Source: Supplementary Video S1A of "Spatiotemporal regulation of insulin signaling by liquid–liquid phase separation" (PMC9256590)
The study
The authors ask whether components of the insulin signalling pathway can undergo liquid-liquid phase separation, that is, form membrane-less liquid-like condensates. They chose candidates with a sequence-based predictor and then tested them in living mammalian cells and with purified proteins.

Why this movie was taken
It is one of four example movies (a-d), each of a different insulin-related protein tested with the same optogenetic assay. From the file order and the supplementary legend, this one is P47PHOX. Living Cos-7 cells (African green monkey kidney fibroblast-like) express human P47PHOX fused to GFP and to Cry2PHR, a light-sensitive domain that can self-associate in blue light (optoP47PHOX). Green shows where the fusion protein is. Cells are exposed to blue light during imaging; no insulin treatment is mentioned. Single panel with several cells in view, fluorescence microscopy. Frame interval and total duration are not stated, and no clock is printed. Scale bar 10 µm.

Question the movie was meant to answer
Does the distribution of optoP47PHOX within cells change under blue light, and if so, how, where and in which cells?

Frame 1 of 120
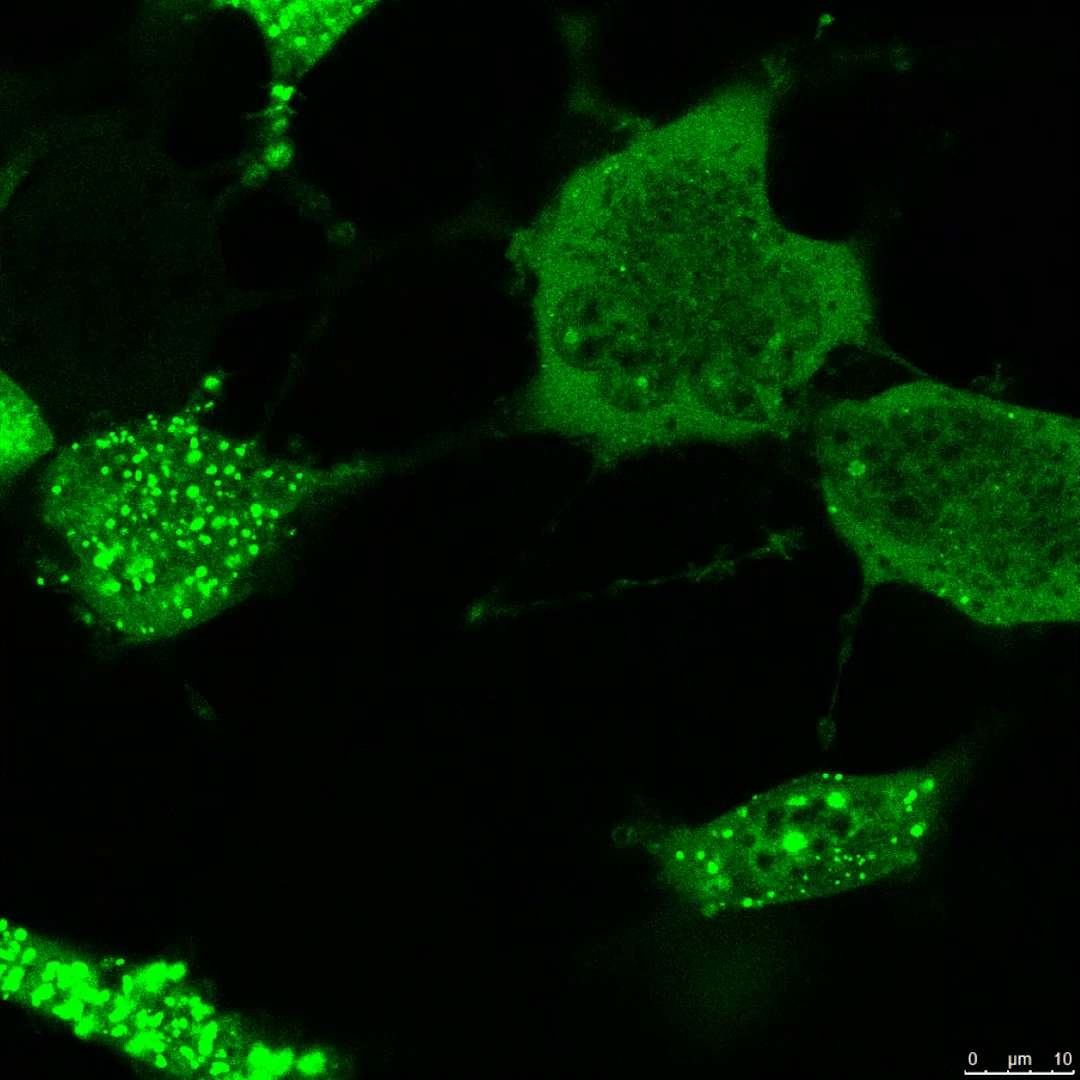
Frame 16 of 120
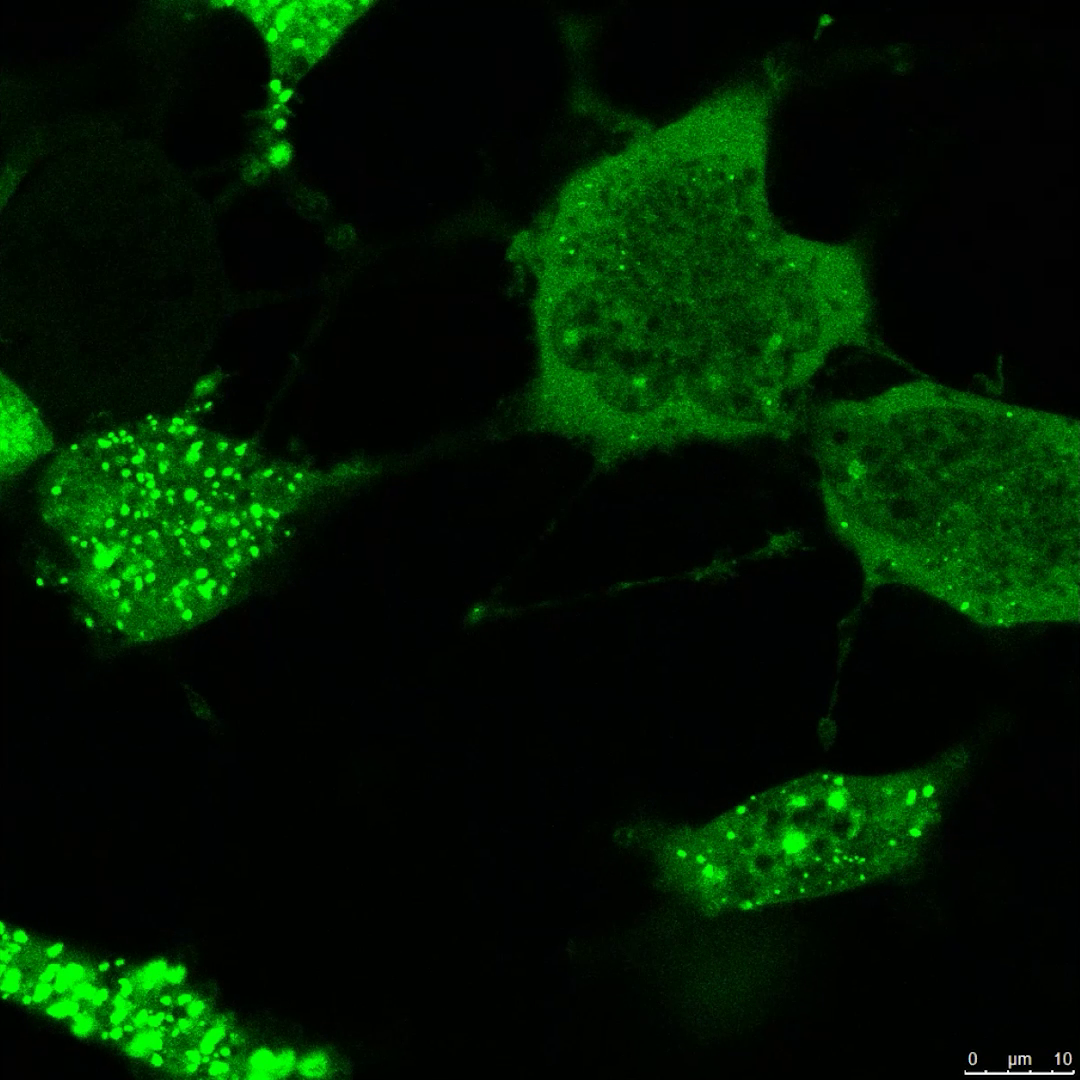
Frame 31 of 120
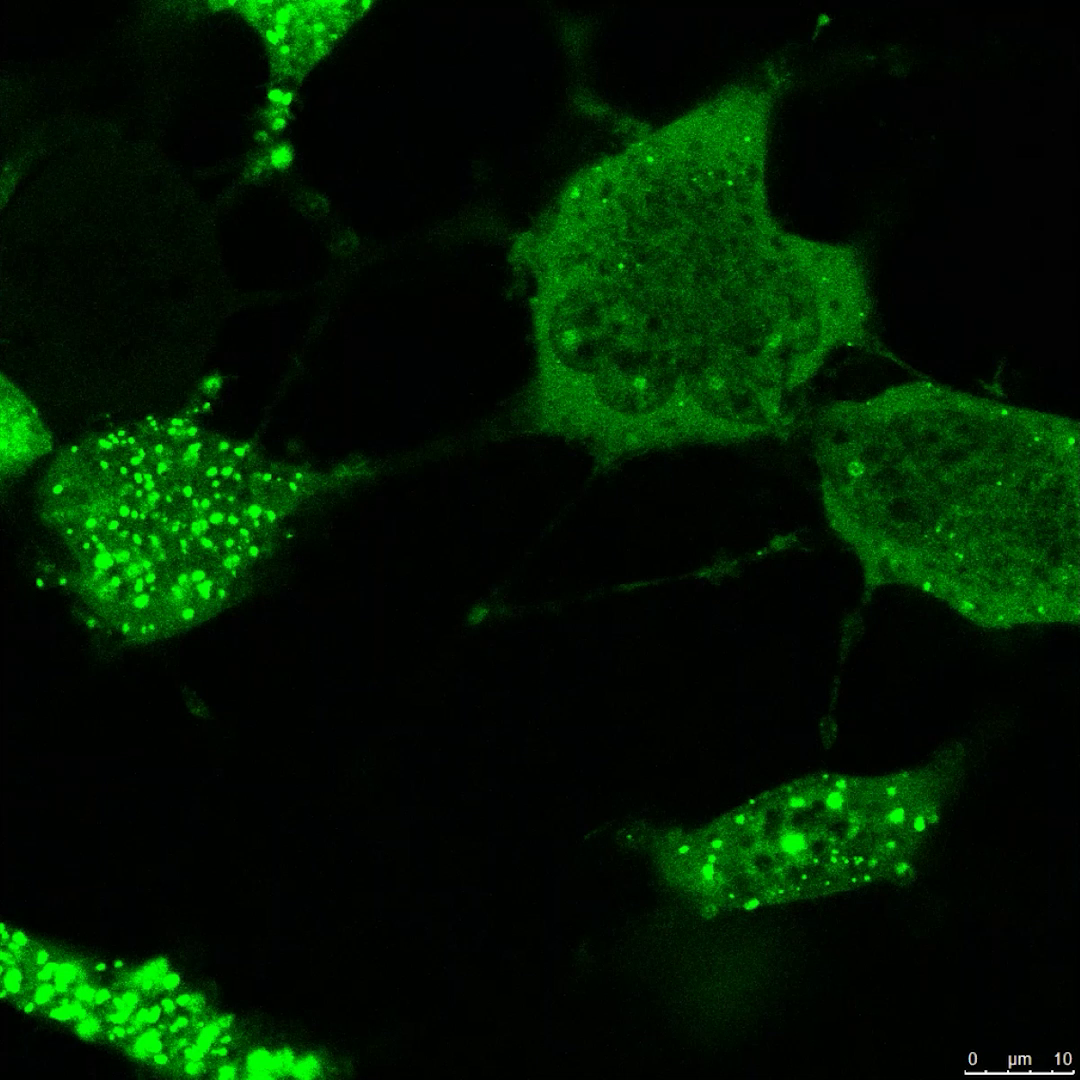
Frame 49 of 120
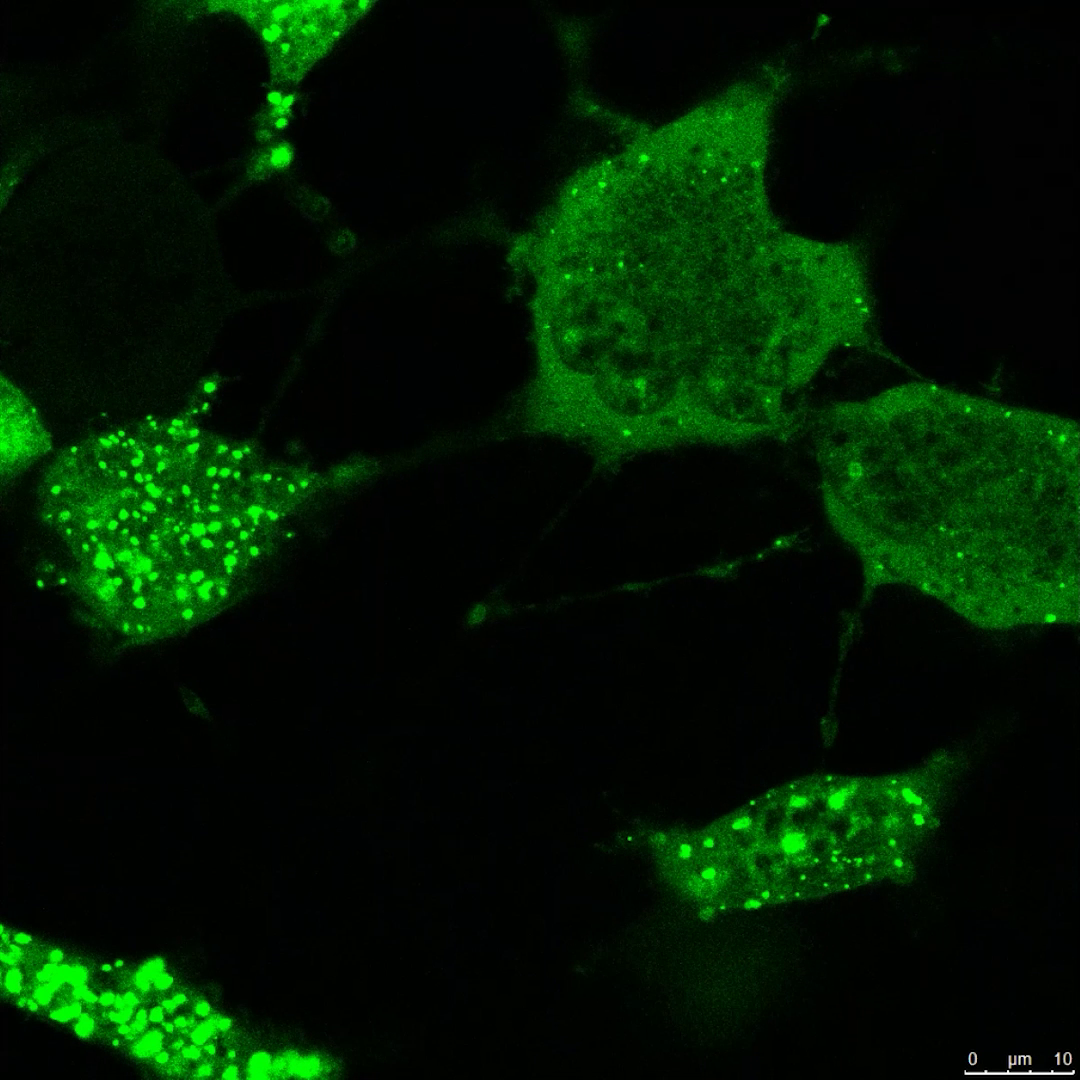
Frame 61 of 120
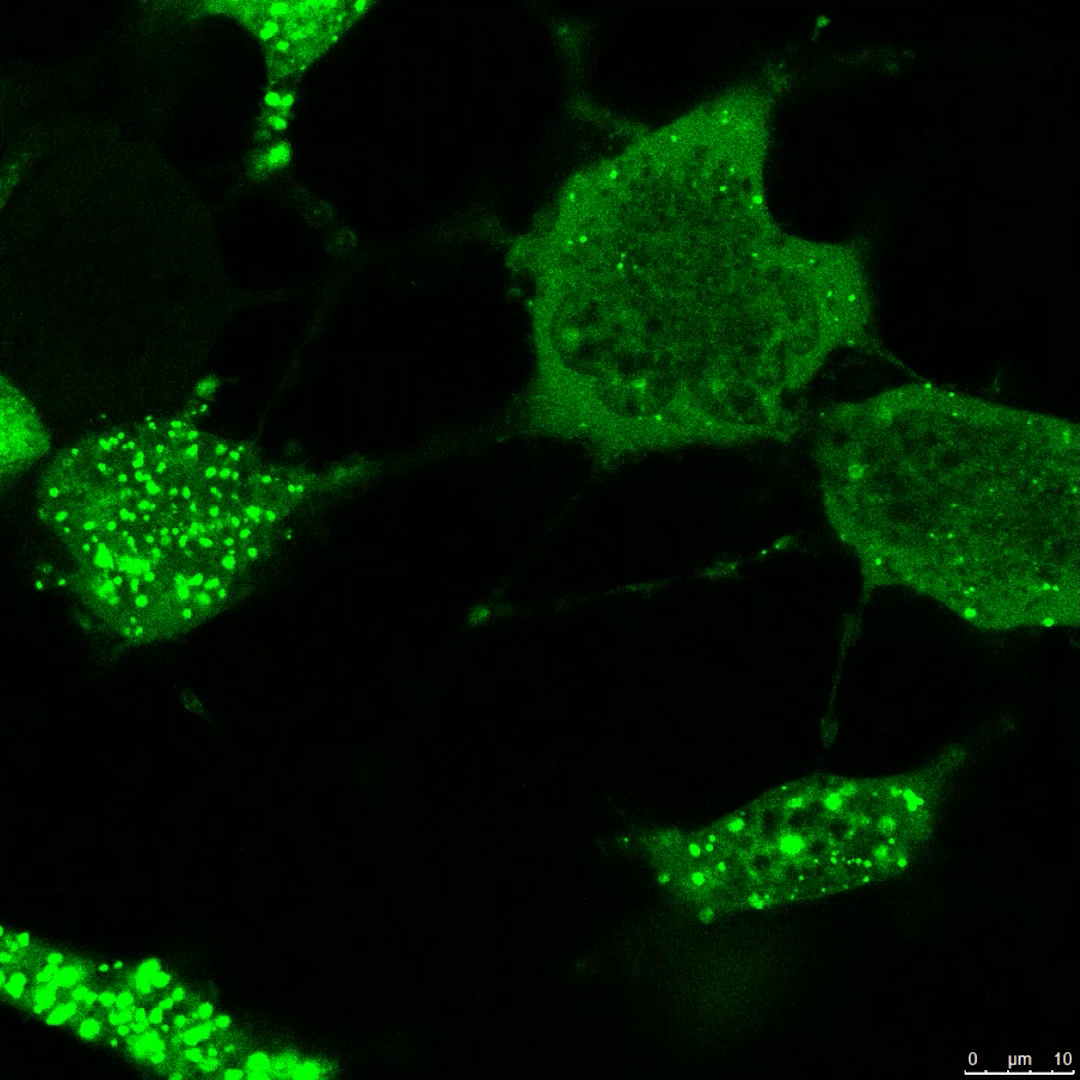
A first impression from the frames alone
Cell state, not only diffuse P47PHOX level, seems to decide whether large puncta exist. Seen: the smaller lower cell has a diffuse background about as bright as the two dispersed cells, yet it holds many large puncta from frame 1 to the end. The cut-off cell looks brighter in its diffuse pool and shows only faint lumps. Known: above a simple saturation concentration, the dilute phase should be similar between cells and extra protein should go into the dense phase. Inference: a cell-specific factor may shift the threshold, such as P47PHOX phosphorylation that opens its SH3 domains, lipid state, binding partners, cell volume or earlier light exposure. Equal dilute signal with very different dense signal could also be ordinary phase coexistence if the dispersed cells sit just at threshold, so total expression must be measured. The cut-off cell may be out of focus or saturated.

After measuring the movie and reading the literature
Droplet-filled and even-looking cells share background brightness
In this one movie, two cells full of bright p47phox droplets have nearly the same background glow as two cells that start out smooth, mostly as expected if the droplet-filled cells simply hold more protein, though total protein alone does not sort every cell.

The tests that would settle this, 3D totals, known light history, mutants and Cry2-GFP alone, cannot be run on these movies. The one that could, a single brightness threshold in 2D, came out mixed.

The observation holds. With puncta masked, the small lower cell reads 73 and the left punctate cell 82, against 78 and 66 in the two smooth cells, yet puncta carry 30% and 36% of their signal against 3% and 5%. A second masking agrees. Large puncta are there in the first image. This covers 2 of 4 punctate cells; the other two have higher backgrounds, perhaps from glare. The movie has only 20 distinct images.

Equal backgrounds with unequal droplets do not by themselves imply a special cell state: phase coexistence predicts them. Mean signal per area sorts 6 of 6 classed cells, smooth 72-79 and punctate 91-152, though partly automatically because puncta add to the mean. Both smooth cells also gain puncta share, to 5.5% and 8.7%. In the ACLY movie, 2 of 2 smooth cells have backgrounds at or above 3 of 4 punctate regions, and both later gain puncta. A p47phox-specific switch is therefore not needed.

But total level does not sort every cell. In the ACLY movie one punctate region has the same mean, 48, as a smooth cell, with 14% of signal in spots against 0.6%. In the main movie, the brightest 5 µm neighbourhoods of the upper smooth cell reach 115, above most of the lower punctate cell's, whose 90th percentile is 102. And the cut-off cell averages 165 without large resolved puncta. That cell is a drifting sliver: its texture fits a punctate cell blurred by 5 pixels, but its outline and one small spot look fairly sharp. Earlier light exposure, thickness or a real cell property could each explain these exceptions.

The paper reports light-induced P47PHOX clusters, partial FRAP recovery (Fig. S1) and concentration-dependent condensates for IRS1 (Fig. 3), but no cell-by-cell P47PHOX comparison in what I read. The nearest opened paper states that Cry2 cluster formation depends on intracellular concentration. New here is only the matched-background comparison in a few cells.

Verdict: a real observation. Expression-dependent clustering near a threshold is the likeliest main cause, about 55%. Cell state is neither shown nor excluded.

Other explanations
1. Light history or puncta formed before frame 1, with slow coarsening (~25% as main cause; may act with expression). For: large puncta in the first image; Methods passages read give no dark-keeping or light dose. Against: neighbours in one field should have had similar light. Untestable here.
2. Cell-specific factor shifting the threshold: phosphorylation, lipid, partner, volume or rounding (~15%). For: E in S1A; the S1B region with dispersed-like mean but many puncta; C and D are compact. Against: no cell-state marker; the same pattern with ACLY does not need p47phox-specific regulation, though a general state is not excluded.
3. Clipping, scaling or mask artefact as the whole explanation (~5%). Against: diffuse levels are far below clipping and two masking methods agree.
For E alone, focus or thickness (~60%). For: D blurred by 5 px matches E's texture, and E's lumps persist between images (r 0.83, as in D, F, G at 0.84-0.88; A 0.49-0.60). Against: E's outline is not obviously blurrier and a small sharp spot is visible.

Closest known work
- PMC5482817 (nearest; opened, passages): kinetics and efficiency of Cry2 cluster assembly correlate with intracellular concentration, and the fused tag matters. Same: concentration-dependent Cry2PHR clustering. Differs: no p47phox and no matched diffuse level between punctate and dispersed cells in what I read.
- PMC9256590 (source; opened, passages and figures): same movie; concentration dependence shown for IRS1 only.
- PMC6406598 (opened, passages): higher-expressing S2 cells cluster faster; Cry2/CIBN system.
- PMC8289413 (opened, passages): a one-component system clamps its dilute phase, multicomponent systems do not; modelling.
- PMC13604679 (opened, passages): optoDroplet study that says expression level was not addressed.
Two searches returned no other p47phox condensate paper. Left as new: only the matched-background comparison in a few p47phox and ACLY cells.

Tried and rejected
- My first verdict that total signal was enough: withdrawn after a check (local overlap of A and C; the S1B edge region).
- Automatic puncta count in E (9-15 puncta, ~30%): it picks up the bright centre; a check shows no large puncta.
- Automatic puncta share in S1B: unreliable for ring-shaped cells; replaced by spot detection in hand boxes, which may include nuclei, edges or neighbours and may split or join cells.
- Summed signal per cell: largest in dispersed A (7.3e6 vs 2.6e6 in C); mainly area, so not a concentration, but it would go against a total-amount threshold.
- Deciding E by focus: texture and edge give opposite hints; unresolved.
- Search for the original optoDroplet paper: not found.

